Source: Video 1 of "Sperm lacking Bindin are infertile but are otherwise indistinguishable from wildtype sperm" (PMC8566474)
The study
The authors inject Cas9 mRNA and guide RNAs against the bindin gene into freshly fertilized eggs of the sea urchin Hemicentrotus pulcherrimus, raise the animals to adulthood, and compare sperm of mutant males with wildtype sperm in form, swimming and behaviour with eggs. Bindin is a protein of the sperm acrosomal vesicle, released when the sperm is activated.

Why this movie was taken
It is a fertilization test. Wildtype eggs (the large round cells) are filmed by light microscopy with no fluorescent marker, so colours report nothing specific. Two panels side by side, labelled in the frames: A (left), wildtype sperm; B (right), Bindin KO sperm. The legend says filming with wildtype sperm starts immediately after sperm addition, and with mutant sperm after 10 minutes of incubation, so the panels are not at the same time after mixing. No clock or scale bar is visible in the first and last frames; the frame interval is not given.

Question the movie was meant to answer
How do eggs and the sperm around them behave with each kind of sperm, and do the two panels differ?

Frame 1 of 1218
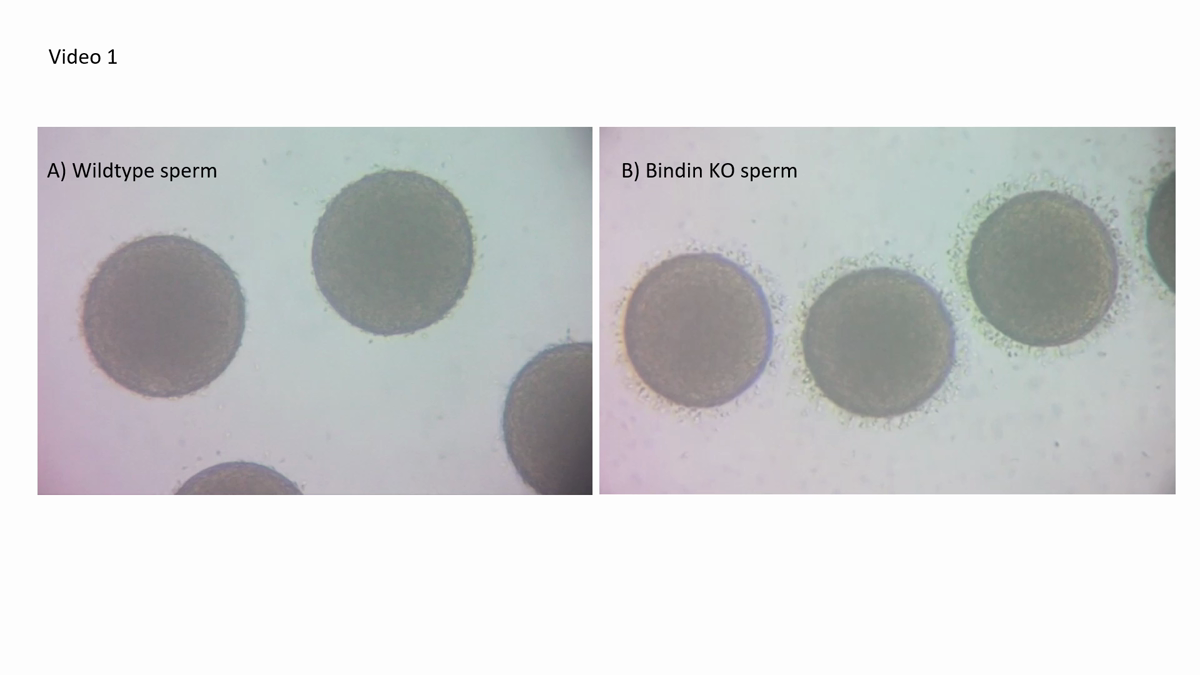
Unfertilized sea urchin eggs are meeting sperm here, and neither set shows the egg's visible answer to fertilization yet. Each egg wears a transparent jelly coat over a thin vitelline layer that lies tight on its plasma membrane, with cortical granules docked just beneath. From other work, jelly triggers the sperm's acrosome reaction: the acrosomal vesicle opens, exposes Bindin and extends an actin-filled process. Bindin bonds the sperm to receptors on the vitelline layer and is thought to help the membranes fuse. Fusion then sends a calcium wave through the egg, the cortical granules empty, and the vitelline layer lifts off as the fertilization envelope, shedding extra sperm and blocking further entry. That envelope is the natural readout for whether sperm lacking Bindin can still fertilize.

With wildtype sperm, just added, the eggs have smooth, close-fitting margins and only scattered small bodies at their edges, probably the first arrivals. With mutant sperm, after 10 minutes, a dense fringe of sperm-sized bodies surrounds each egg, yet no clear envelope stands off the surface. Mutant sperm therefore appear able to reach and gather around eggs, probably within the jelly, without having activated them. One still cannot show whether they are swimming or attached, and the unequal starting times make the fringe densities not directly comparable.

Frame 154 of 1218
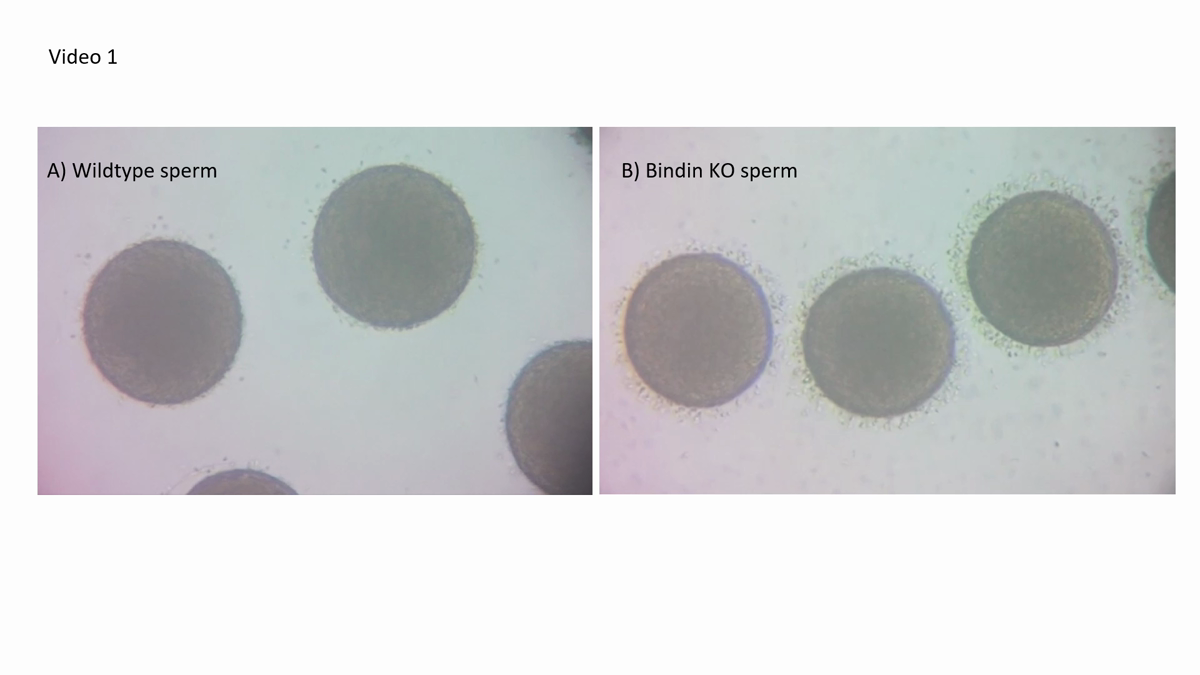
The lowest wildtype-inseminated egg is the first to answer. Its vitelline layer begins to separate along its left side about four-fifths of the way through this interval, and by the end a thin arc with a few sperm on it stands clear of the egg there, while its top and right side are still tight. This is the expected start of the fertilization envelope: cortical granules have probably emptied on that side, cutting the layer's attachments and drawing in water beneath it. In other sea urchins, calcium rise and separation come within about a minute of fertilization (PMC9100012), and the legend puts membrane rising about 30 seconds after sperm addition, so the fusing sperm probably arrived well before the lift. It cannot be identified here.

The other wildtype-inseminated eggs still gather sperm, which make their outlines slightly rougher, and their margins stay close-fitting. Binding or fusion could already have happened on them unseen.

The mutant-sperm eggs show no envelope, but their fringe and the free specks are entirely unchanged, so this panel is a held image and says nothing about motility.

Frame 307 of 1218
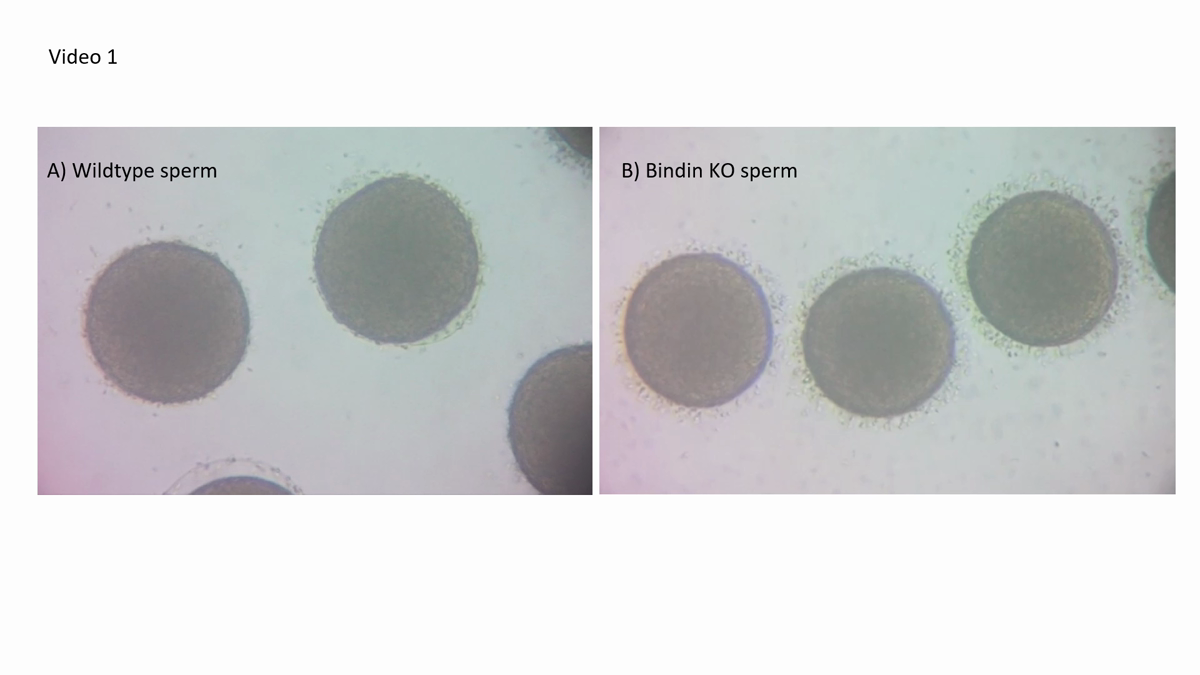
Three wildtype-inseminated eggs are now lifting their vitelline layers, but in two of them the first lifts are small and do not stay put. The lowest egg spreads its separation from the left side over the top, and its sperm-studded envelope ends well clear of the surface. Cortical granule enzymes cutting the layer's attachments, and water swelling the space beneath, would give this.

The upper egg begins with a blister at its lower left, with the egg surface flattened beneath it. The raised sector then moves along the bottom to the lower right, roughly a fifth of the circumference, while its first position looks tight again. Sperm on the rim shift the same way by only about 10 to 20 degrees, so turning of the egg explains only a small part. Released material may be spreading sideways under the layer, or the egg may be settling back against it. Late in the interval a second gap opens at its upper left, again over a flattened surface. The left egg raises a similar small blister on its left flank around frames 200 to 215, denting the egg beneath, and it is gone by about 250. This may be limited granule release, or a raised patch that left the visible rim.

Eggs therefore respond asynchronously. The mutant-sperm panel is still held, without envelopes.

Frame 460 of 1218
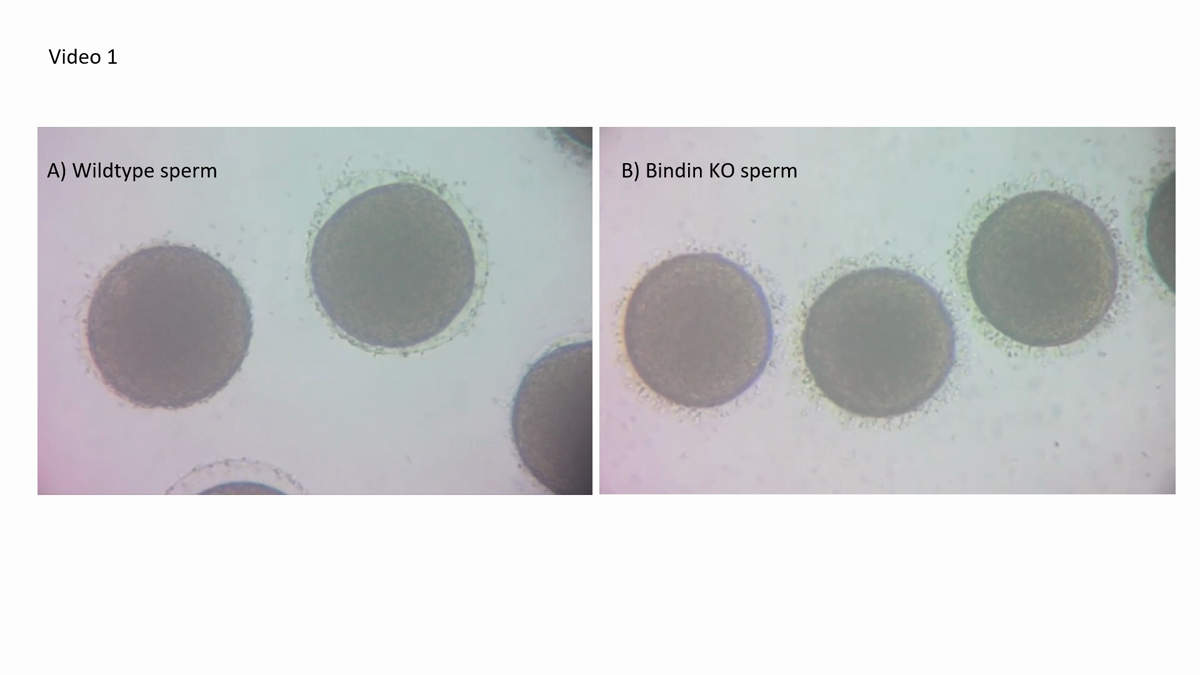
The wildtype-inseminated eggs show both lasting and failed envelope lifting. The upper egg extends its envelope from the lower right up the right side and from the upper left over the top, until it stands off most of the circumference and stays narrowest at the lower left. Its upper-left surface is flattened exactly where the gap is deepest, so pressure or uneven release beneath the layer may be pressing the cortex in. Sperm-sized bodies ride outward with the envelope, as expected if they are bound to the former vitelline layer.

The left egg raises a second, larger blister at its lower left. It appears around frame 330, is deepest near 370 to 380 with the egg clearly dented beneath, then sinks back, leaving only a faint remnant by about 430 to 440. As the egg rounds up again, released material has probably spread under the layer; a limited cortical reaction, or a patch turning out of view, are alternatives. The egg therefore begins to respond but has no complete envelope yet.

The right egg also activates: its layer lifts over its top from about frame 360 and the gap spreads down its left shoulder. The lowest egg's gap deepens by about a third, so its expansion has slowed but not stopped.

The mutant-sperm panel is still held, without envelopes.

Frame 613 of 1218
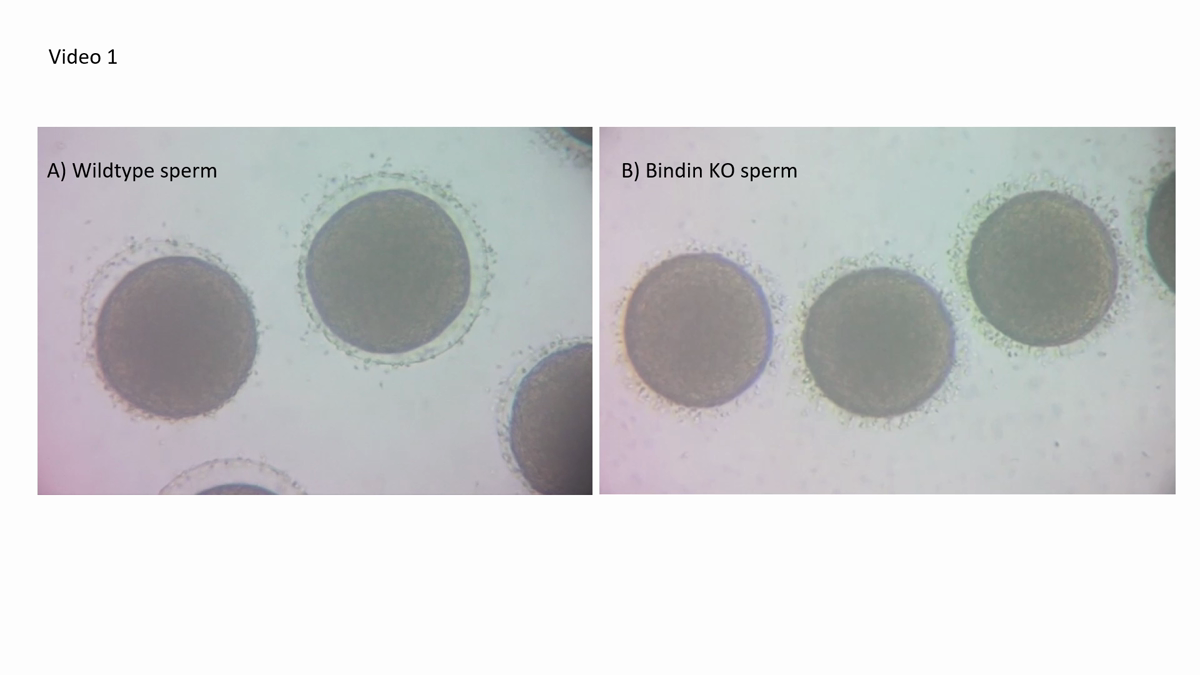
The left wildtype-inseminated egg now lifts an envelope that stays. After its two earlier blisters sank back, a layer separates at its upper left from about frame 475, the gap deepens within some 60 frames and extends over the top and left, and the lower right stays close-fitting. Cortical granules have probably now emptied widely on this side, with release or detachment lagging opposite. The shifting sites of first lifting make it unsafe to place the fusing sperm at this spot. Bound sperm move outward with the envelope as the egg body shifts away from the lifted side, adding to the gap's lopsidedness.

The upper egg's envelope now encircles it. Its flattened contour relaxes partly but does not become fully round, perhaps as the remaining attachments release and pressure evens out beneath the envelope. The right egg's separation has spread from its top down its left flank, carrying sperm with it. All four eggs that can be followed now have lasting envelopes, which they raised at different times.

The mutant-sperm eggs still lack envelopes, in a panel that remains held.

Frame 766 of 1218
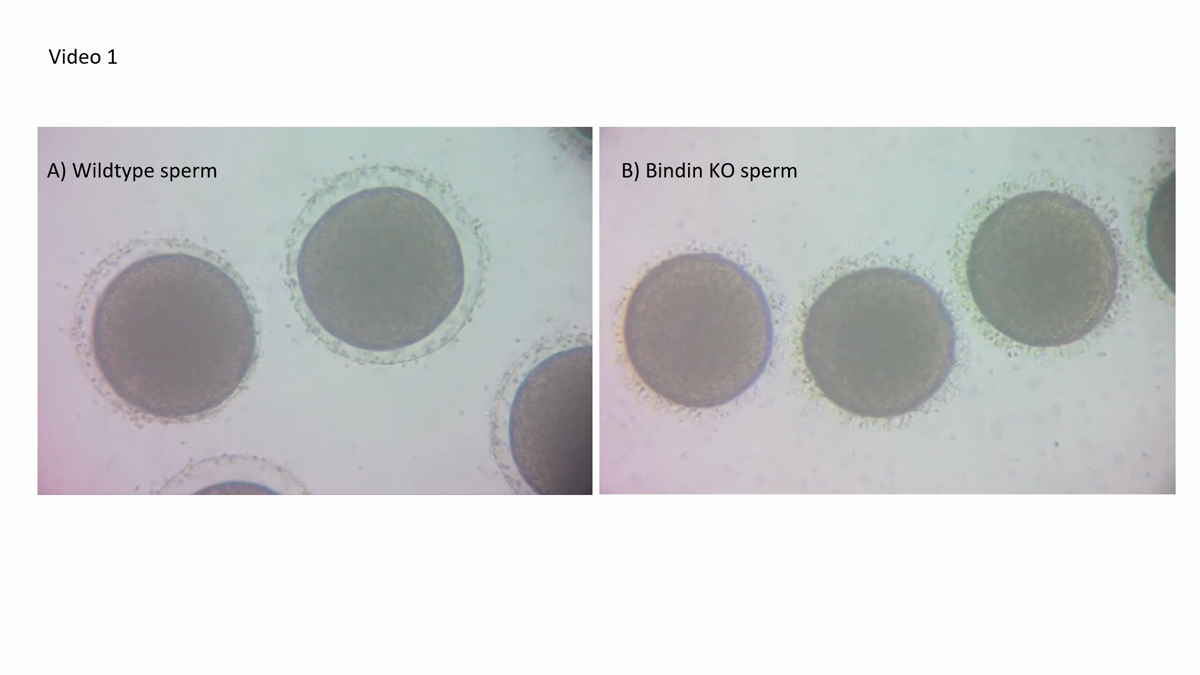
The wildtype-inseminated eggs are extending and swelling envelopes already begun. In the left egg, separation now reaches the right flank and is close to complete, with the gap still thin at the lower right, where the envelope was tight before. Its lopsided gap also becomes more even, because the widest part changes little while the tight side opens, so the lag was probably delayed granule release or detachment on that side, with the egg body settling within the envelope. The right egg's gap roughly doubles along its left flank, consistent with continued water uptake, while the lowest egg's envelope holds steady, apparently near full expansion.

The upper egg's envelope swells modestly, mostly over its upper and left sides, while the egg inside keeps its slightly angular outline. Since the envelope stands clear around it, tethering alone is a weaker explanation for a lasting shape; an imprint left by the earlier uneven lifting, or cortical actin remodelling, known after sea urchin fertilization, are plausible. Sperm remain with the envelopes, held away from the egg surface.

The mutant-sperm panel is unchanged and shows no envelopes.

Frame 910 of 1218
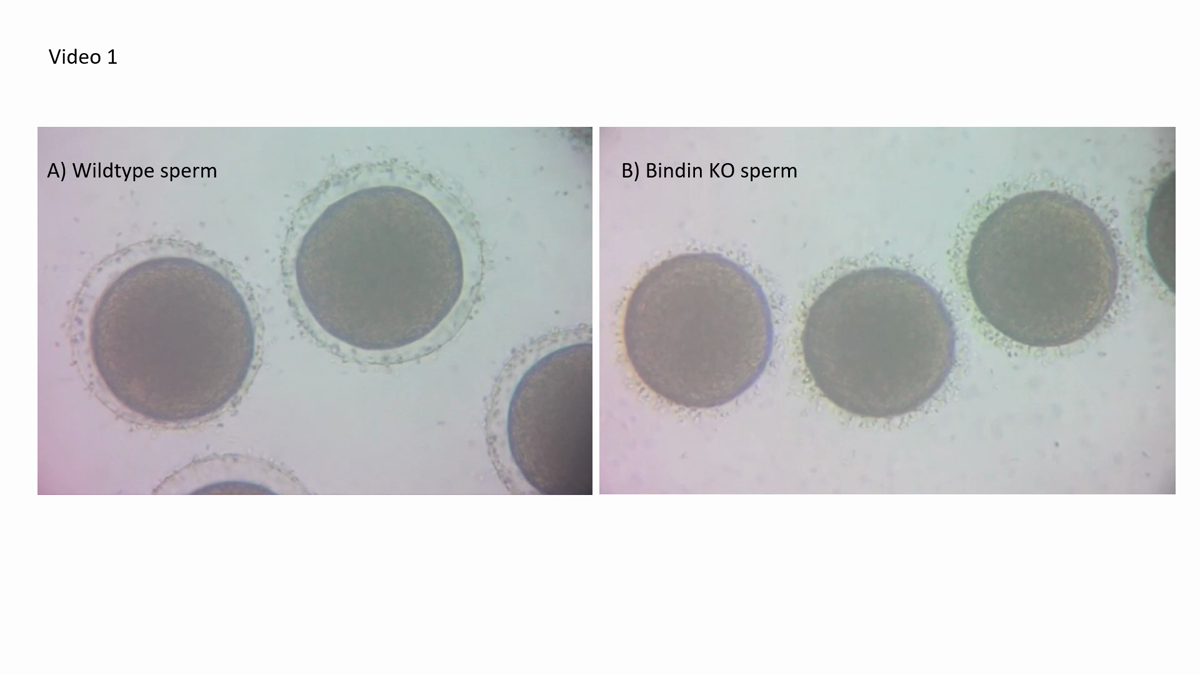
The wildtype-inseminated eggs are in late envelope expansion, and the sides that were slowest to lift now gain most. The left egg's gap opens along its right and lower-right side, where it was thinnest, and also deepens over the top as the egg body sinks slightly within the envelope. It remains widest at the upper left, but the whole circumference is now separated, so release or detachment was delayed on the far side and not absent there. Continued water uptake beneath the envelope would widen both sides. The right egg's gap also grows modestly.

The upper egg shows the same pattern: its narrow lower-left gap grows by about a third, while its already wide right side gains little. The lowest egg's envelope holds nearly steady. This fits swelling that slows as water uptake balances the stretched envelope's resistance. The upper egg stays angular inside its wide gap, so tethering to the envelope is unlikely to hold that shape. Sperm remain with the envelopes; those appearing over the gap probably lie on the envelope's near or far surface.

The mutant-sperm panel is unchanged, without envelopes.

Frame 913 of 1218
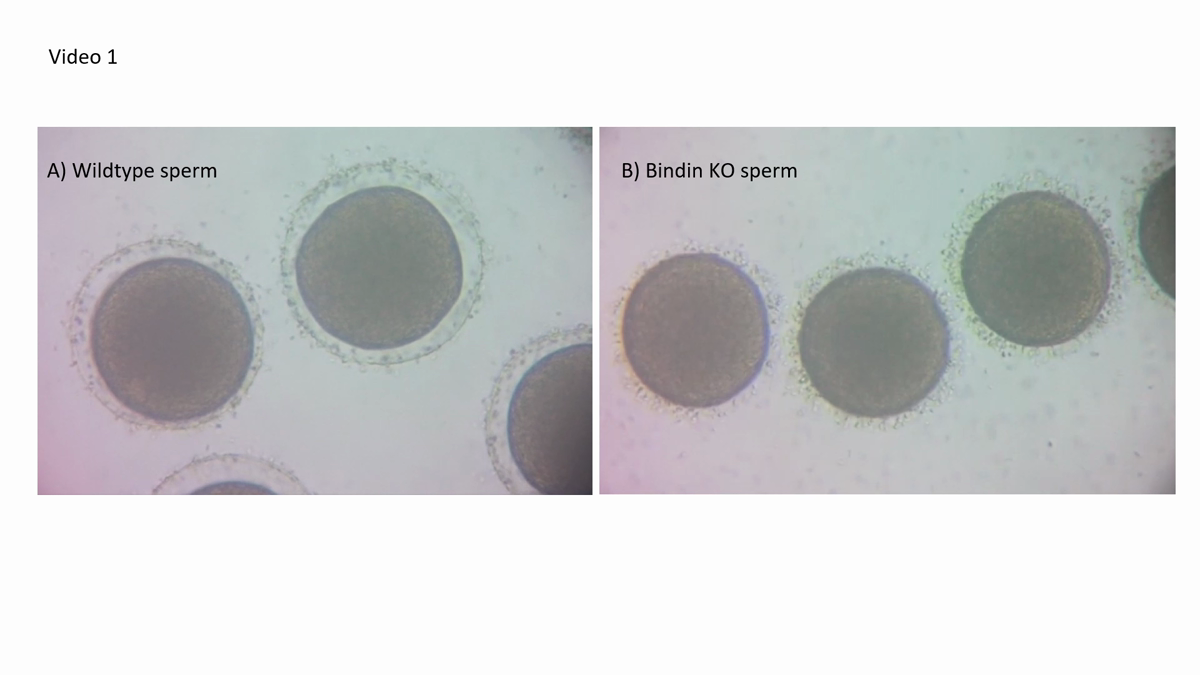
The mutant-sperm eggs still show no activation: each keeps a close-fitting margin inside its fringe of sperm, with no envelope lifting. Nothing biological has changed in these few frames. The held image is replaced by the start of the clip, showing the same eggs, fringes and specks in the same arrangement at about one percent different width, so the apparent sideways shift is a display change and not flow or pushing by sperm. The earlier stillness is therefore no evidence that mutant sperm were immotile, or that eggs failed to respond over that time; the real observation of these eggs begins here. What can be said is that after 10 minutes with Bindin-lacking sperm, eggs ringed by many sperm have no envelope.

The wildtype-inseminated eggs keep their raised, sperm-studded envelopes without visible change, which is uninformative over so short an interval.

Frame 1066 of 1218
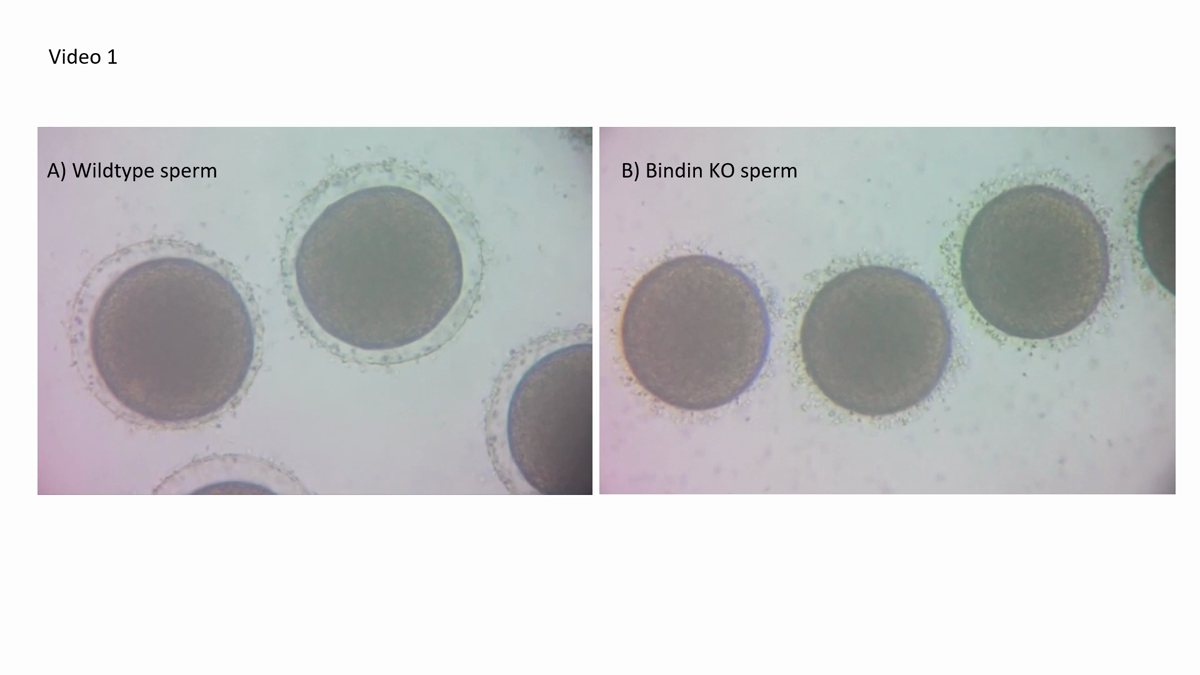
Eggs surrounded by Bindin-lacking sperm remain unactivated, and this panel is now playing, so the absence of a response can be followed over time. Every margin stays close-fitting and no envelope lifts anywhere, even though the filming began 10 minutes after mixing. The failure lies before visible cortical granule release; acrosome reaction, binding, fusion and a poorly responsive egg batch cannot be separated in this view. In other work on this species, bindin-mutant sperm underwent the acrosome reaction and touched eggs but did not bind them (PMC8403831), which favours failed binding.

The mutant sperm appear active. Their fringe changes pattern within a few frames faster than the texture of the egg it surrounds, whereas sperm on the wildtype envelopes had largely kept their places. That fits sperm moving loosely in the jelly instead of fixed to the vitelline layer, though individual paths cannot be traced.

The eggs sway sideways together by small amounts, and the right-hand full egg rises early and then nearly settles while its neighbours stay closer to level. Local flow or sperm beating could do this.

The wildtype panel is now held, so its stillness says nothing about later development.

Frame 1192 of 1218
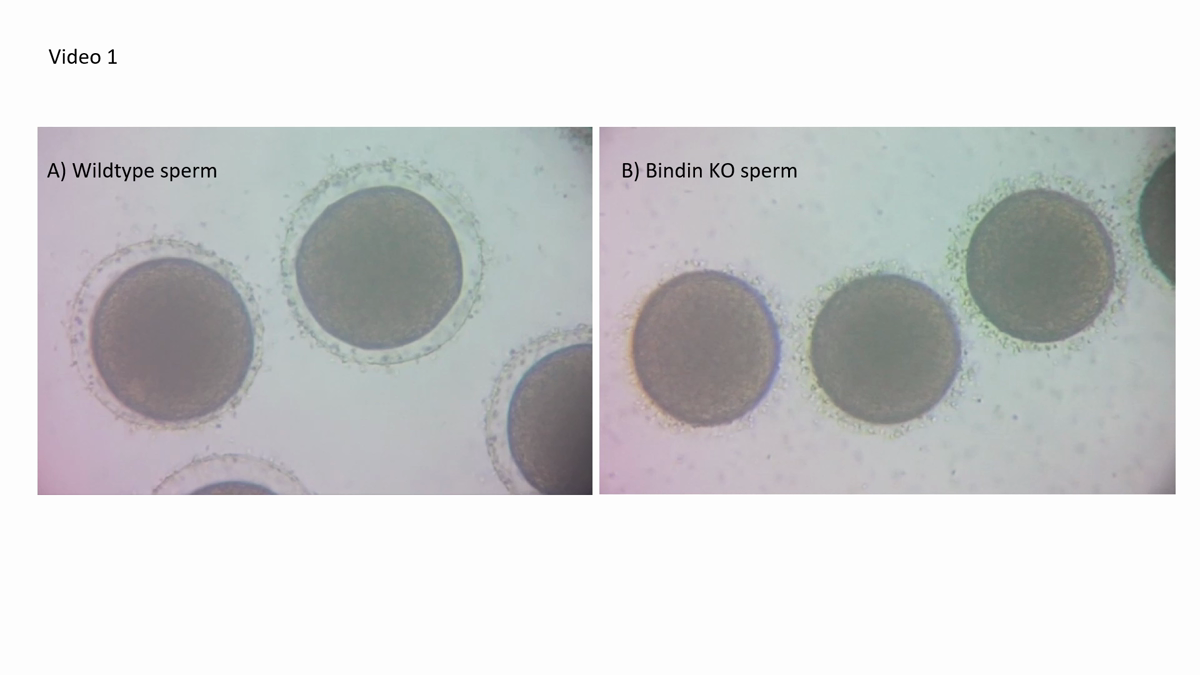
Eggs surrounded by Bindin-lacking sperm still do not activate: each margin stays smooth and close-fitting inside a persistent sperm fringe, and no sector lifts an envelope, not even a small blister of the kind two wildtype-inseminated eggs raised before their lasting envelopes. Here the sperm gather but cortical granule release never becomes visible, as expected if Bindin is needed to bind the vitelline layer and so bring the membranes together for fusion. This view alone would look the same with a failed acrosome reaction or a poorly responsive egg batch.

The mutant-sperm eggs barely move at first, then drift together down and to the right, the leftmost furthest and the right-hand full egg least. This graded, shared direction favours uneven fluid flow, though beating sperm could add to it. The fringes travel with their eggs, so most of these sperm are probably held in the jelly, but that does not show Bindin-independent attachment to the egg surface.

The wildtype panel remains held.

